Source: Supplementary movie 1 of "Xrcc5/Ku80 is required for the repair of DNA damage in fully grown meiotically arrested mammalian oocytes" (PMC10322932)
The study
The authors delete Xrcc5, which encodes the DNA repair protein Ku80, in mouse oocytes. They expose fully grown oocytes, arrested at the germinal vesicle (GV) stage of meiotic prophase I, to etoposide, a drug that causes DNA double-strand breaks, and compare DNA repair and meiotic maturation with wild type.

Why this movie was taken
It is the untreated wild-type (Xrcc5 fl/fl; Gdf9 +/+) control for the live-imaging series. GV-stage oocytes from hormone-stimulated females, stripped of surrounding cells, were held in arrest with IBMX in M2 medium for 3 h without etoposide, then released from IBMX and filmed in culture. The view is a single greyscale bright-field panel with several oocytes; no fluorescent marker is visible in the supplied frames. The paper gives a 5-min imaging interval. No clock or scale bar is visible in the supplied frames, and the time of the first frame after release is not stated.

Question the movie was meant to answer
How do the appearance and meiotic stage of untreated wild-type oocytes change, if at all, after release from arrest, and when?

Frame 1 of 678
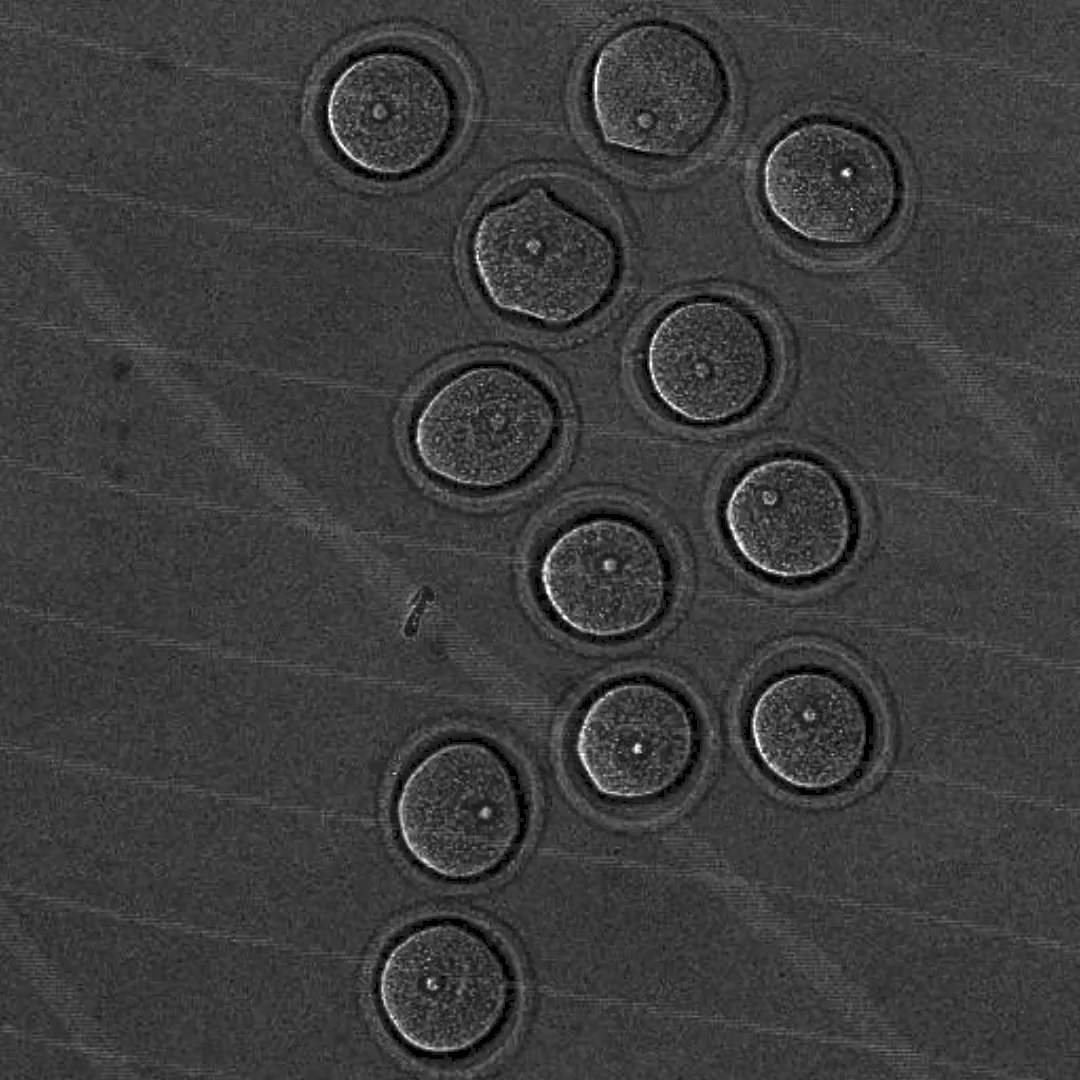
Twelve fully grown mouse oocytes are still in prophase I arrest, each with an intact germinal vesicle (GV), the large oocyte nucleus. The evidence is the single round, refractile nucleolus visible inside every cell, though faint in one. The nuclear envelope itself is hard to trace in this bright-field view, so the nucleolus serves as the marker of the GV. Each oocyte sits inside its zona pellucida, the glycoprotein coat seen as a pale outer ring, and none shows a polar body. Two have angular outlines, which may reflect uneven cortical tension or attachment to the zona.

In the follicle, high cAMP keeps protein kinase A active and CDK1-cyclin B inhibited. IBMX imitates this by blocking the phosphodiesterase that breaks down cAMP. From other work, once IBMX is removed, cAMP falls and CDK1 activates, dissolving the envelope and nucleolus (GV breakdown, GVBD), usually within a few hours. The spindle then starts to assemble, and the first polar body follows many hours later.

These cells carry functional Ku80 and received no etoposide, so they set the baseline timing and success of maturation against which damaged or Ku80-deficient oocytes can be judged. Release has already occurred, but no oocyte shows GVBD yet.

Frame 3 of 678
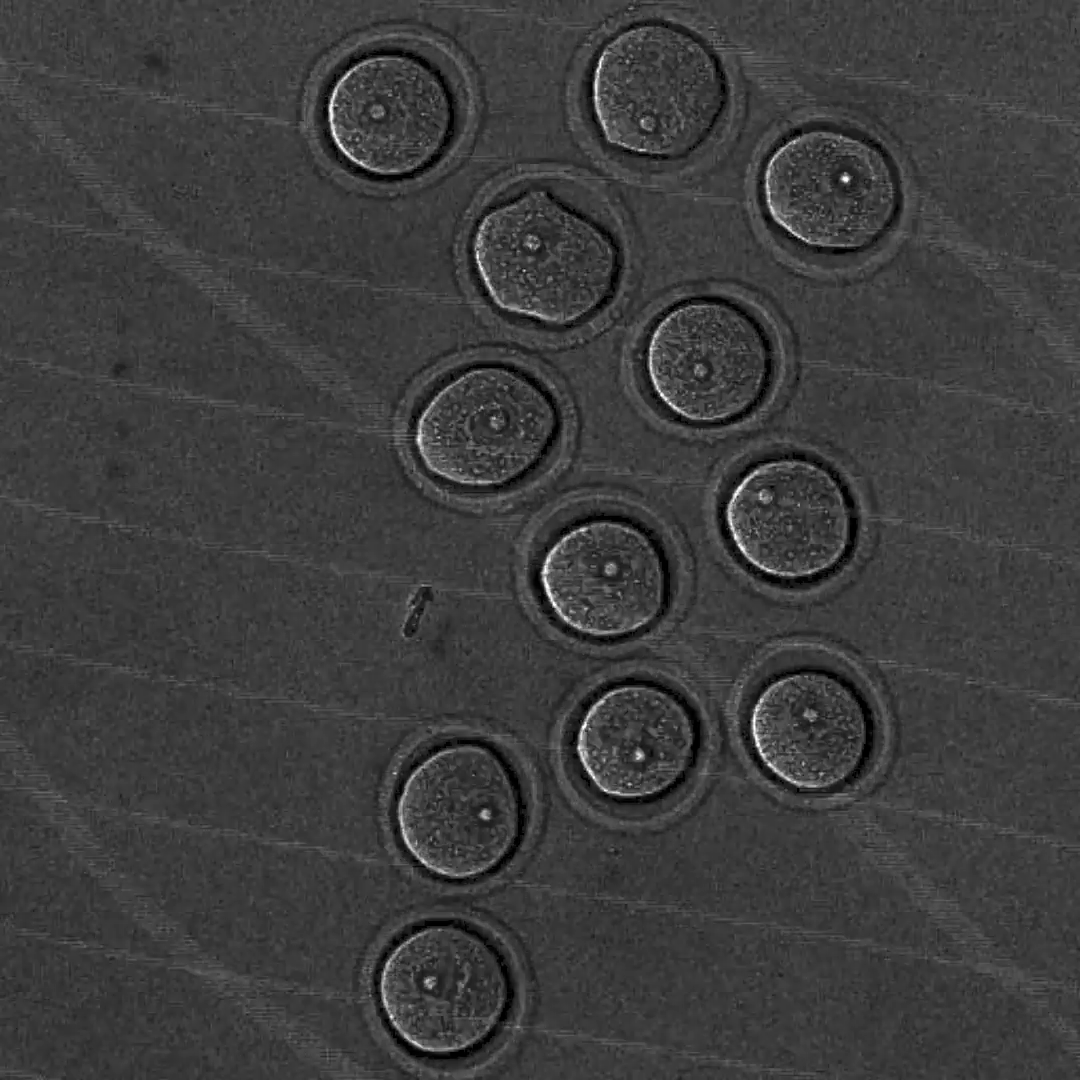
All twelve oocytes remain in prophase I arrest, each keeping a single compact nucleolus and therefore, by that marker, its GV. The nucleolus that was faint in the first frame is now clear, so that oocyte was not losing its nucleus; a small shift in focus or image quality probably explains the difference. No polar body has appeared, and the two angular oocytes keep their outlines.

The interval contains a single change of image, so it probably spans one 5-minute time point. Over so short a time, the cells can be well into the response to release with nothing to see. Phosphodiesterase 3A is probably breaking down cAMP and protein kinase A activity falling, but CDK1-cyclin B has evidently not reached the level that dissolves the envelope and nucleolus. Bright-field images cannot show these upstream steps, so the nucleolus's disappearance remains the first clear sign to watch for.

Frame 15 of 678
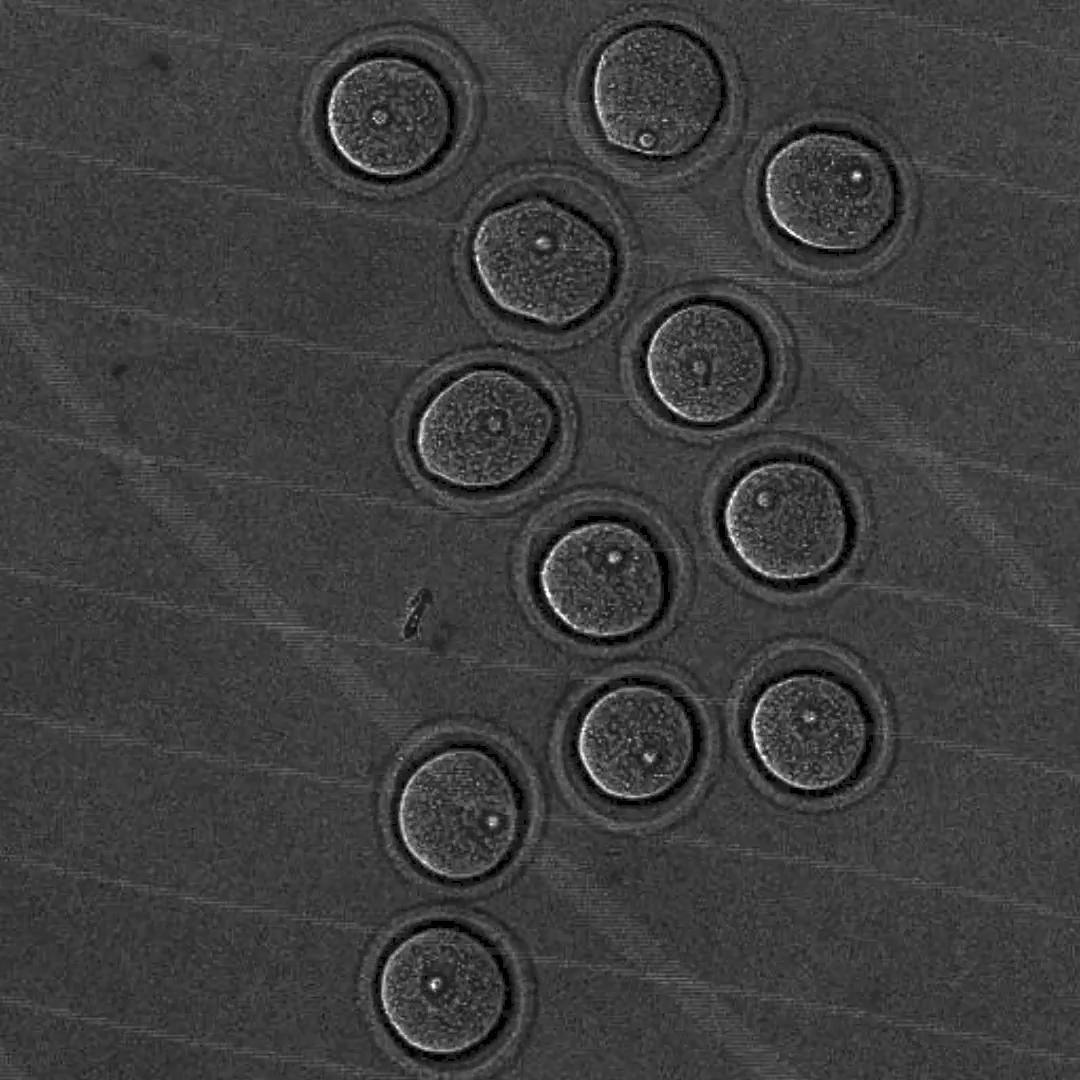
All twelve oocytes still hold prophase I arrest by the nucleolar marker, so CDK1-cyclin B probably remains below the level needed for GVBD. Their interiors are not static, however. In several cells the nucleolus drifts outward over successive frames, most clearly in the uppermost oocyte, where it moves from about half to about three quarters of the way out and ends close beneath the cortex. The upper right and central oocytes show smaller outward shifts. The uppermost cell's flattened edge stays in place, so simple rolling is a poor explanation. Either the whole GV is migrating or the nucleolus is moving inside it; without a clear envelope, I can't separate these. In other work on mouse oocytes, a gradient of actin-positive vesicle activity pushes the nucleus toward the centre during prophase (PMC7054987). Outward drift is not what that centring alone would produce, so what drives it here is a guess.

The most angular oocyte loses its sharp peak but stays faceted, probably as local cortical tension evens out or a contact with the zona releases.

The images change only three times, so the interval is about 15 minutes at 5 minutes per time point.

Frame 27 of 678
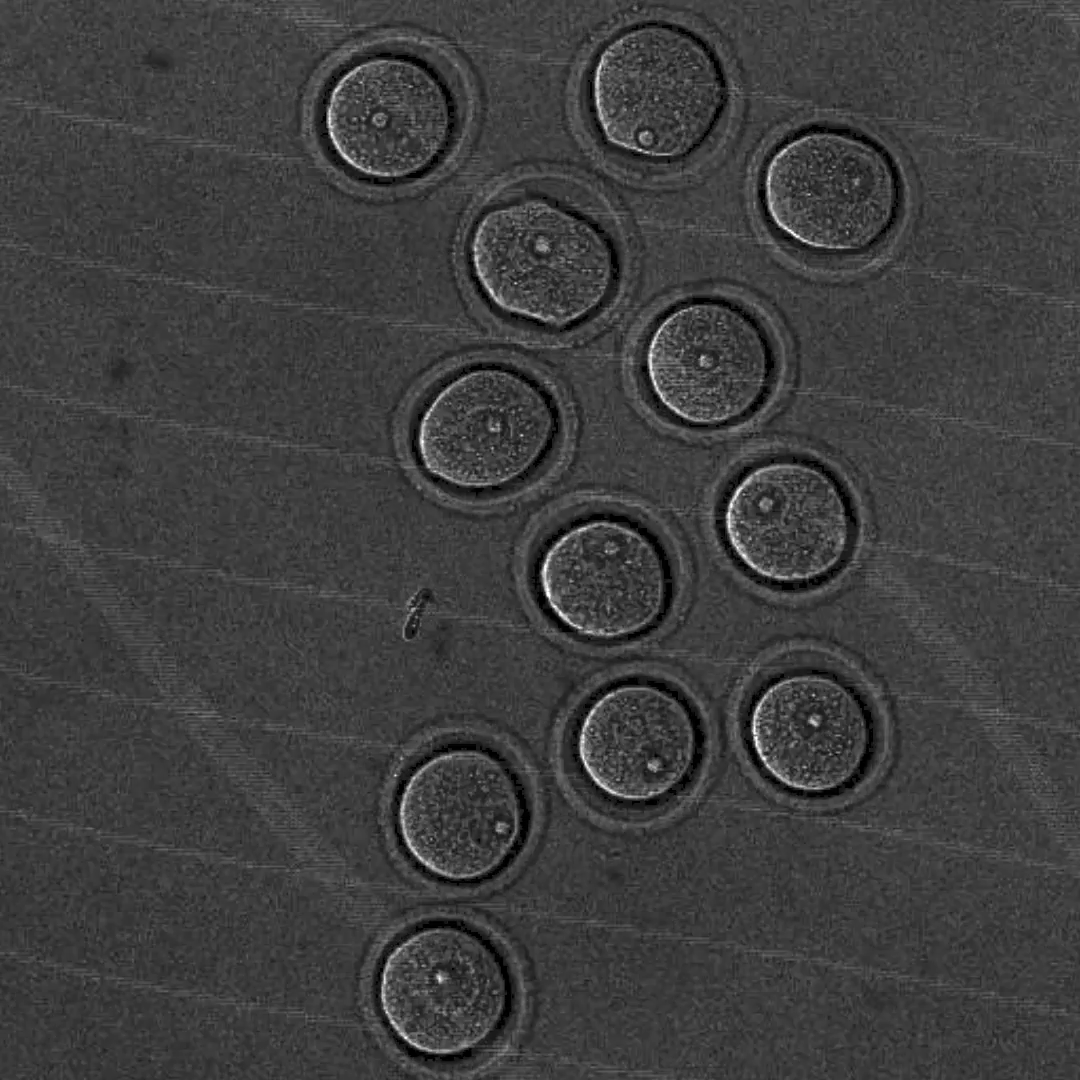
The first oocyte may be starting GVBD. In the upper right cell, the nucleolus stays sharp and bright for most of the interval, then becomes only a faint spot in the latest frame. If this is real, rising CDK1-cyclin B activity is probably disassembling the nucleolus as the envelope opens. One faint frame is not proof: an earlier faint nucleolus came back, and another cell's nucleolus also dims here, so a focal shift remains possible. The other oocytes still show a nucleolus, so at most one is leaving arrest.

Small nucleolar displacements continue, toward the cortex in two of the lower cells, while the uppermost cell's nucleolus stays beneath its flattened edge. The most angular oocyte remains clearly faceted.

This interval again spans three changes of image, about 15 minutes at the stated 5-minute spacing. If every frame were a time point, 678 frames would exceed 56 hours, far longer than meiotic maturation normally takes, so playback clearly repeats time points.

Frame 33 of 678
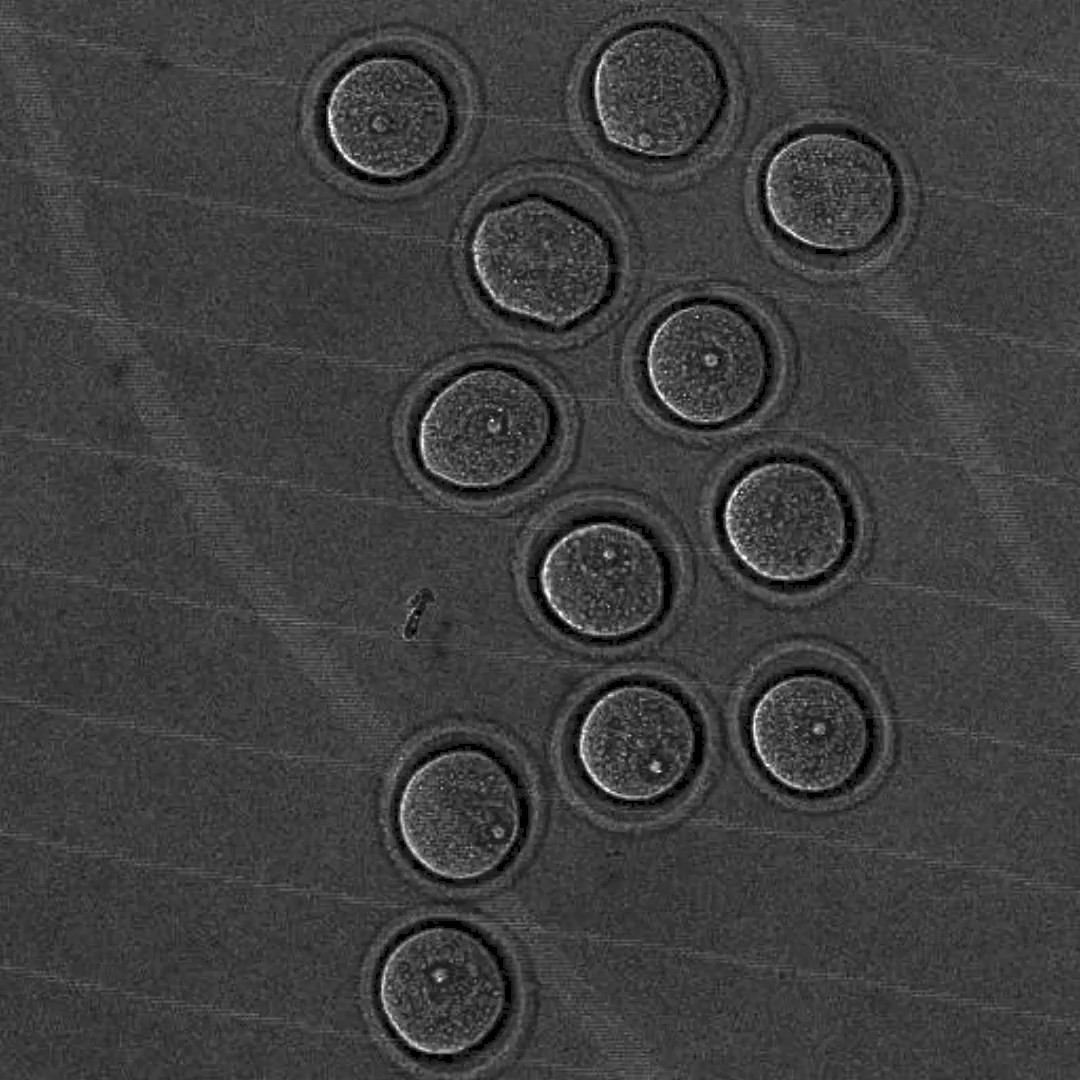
GVBD is probably under way in up to three of the twelve oocytes. The upper right cell, whose nucleolus had faded to a trace, now shows none. The nucleolus has also gone, or become almost impossible to see, in the strongly angular oocyte and in the right-hand cell below the centre, where it was distinct just before. Such an abrupt loss fits the switch-like rise of CDK1-cyclin B known from other work, in which CDK1 activates Cdc25 and inhibits Wee1-family kinases, reinforcing its own activity.

The other nine oocytes keep a nucleolus and probably remain below that threshold. Some of these nucleoli dim while others sharpen at the same step, so focus or nuclear movement could account for part of the change; continued absence would settle it.

All the change falls in one step between otherwise repeated images, so this interval probably spans a single 5-minute time point. No polar body is visible.

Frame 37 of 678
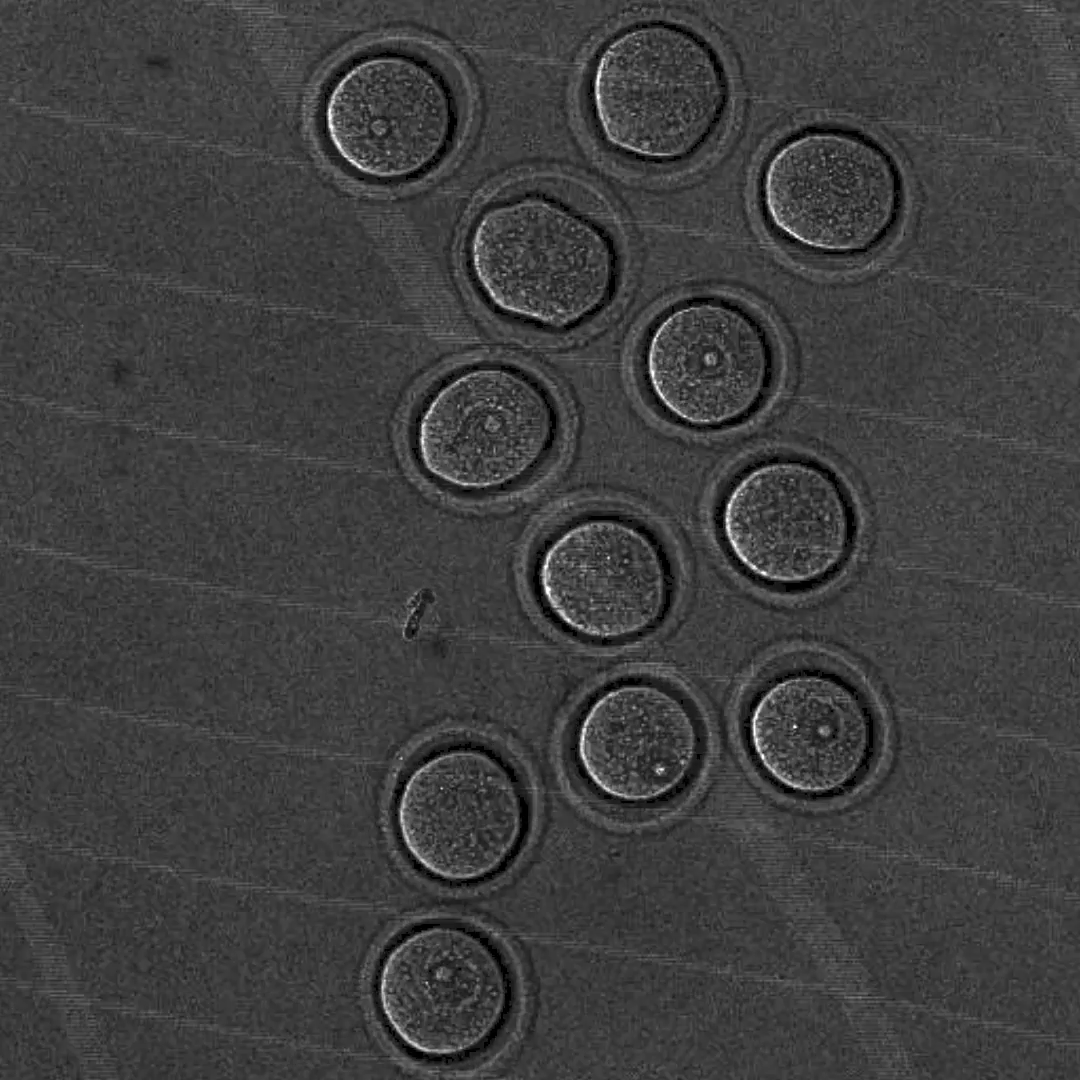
GVBD is probably spreading through the group: six of the twelve oocytes now lack a clear nucleolus. The three that lost it earlier have not regained it, which strengthens the case that CDK1-cyclin B has pushed them out of arrest. Three more join them: the uppermost oocyte, the rounded cell just below the centre, and the lower left cell, each with a distinct nucleolus until the single step where the image changes, probably one 5-minute time point.

The other six keep a recognisable nucleolus. In the lower central oocyte it is a compact bright spot near the cortex; it can be followed there step by step from the middle of the cell, so it is the same nucleolus displaced outward. Around several persisting nucleoli a faint ring can be seen, possibly the GV boundary, which would fit nuclei still intact. Such staggered timing suggests each oocyte crosses its CDK1 threshold independently.

Nucleoli also soften in some cells that retain them, so a focal change may exaggerate the difference. No polar body has formed.

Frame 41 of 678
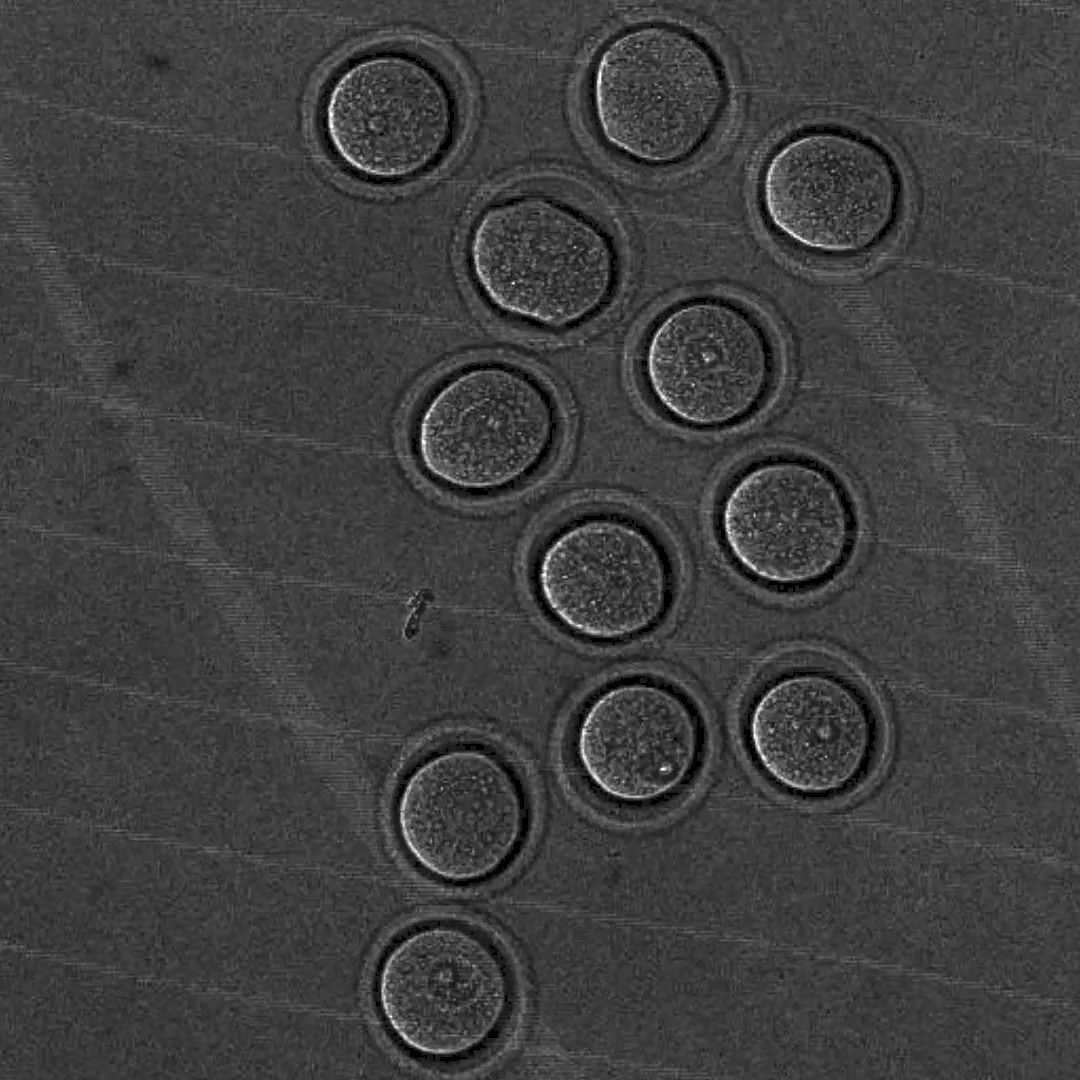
GVBD is probably continuing through the group: the six oocytes that had lost a clear nucleolus still show none, which makes a passing focal change less likely for them. Two of the remaining oocytes may now be following. The left-hand oocyte just above the centre and the lowermost oocyte have the most weakened nucleoli, each reduced to a faint trace, while those in the upper left and lower right cells are dim but recognisable. The central upper oocyte keeps a clear one. Fading may reflect CDK1-driven nucleolar disassembly, though a focal shift could still explain part of it.

The lower central oocyte's nucleolus stays bright close beneath the cortex, so this cell is probably still arrested. Its position does not by itself bring on breakdown, since other cells lost nucleoli that lay nearer the middle.

The uppermost oocyte gains a slight corner on its right edge, perhaps from altered cortical tension or slight turning within the zona. No polar body has formed.

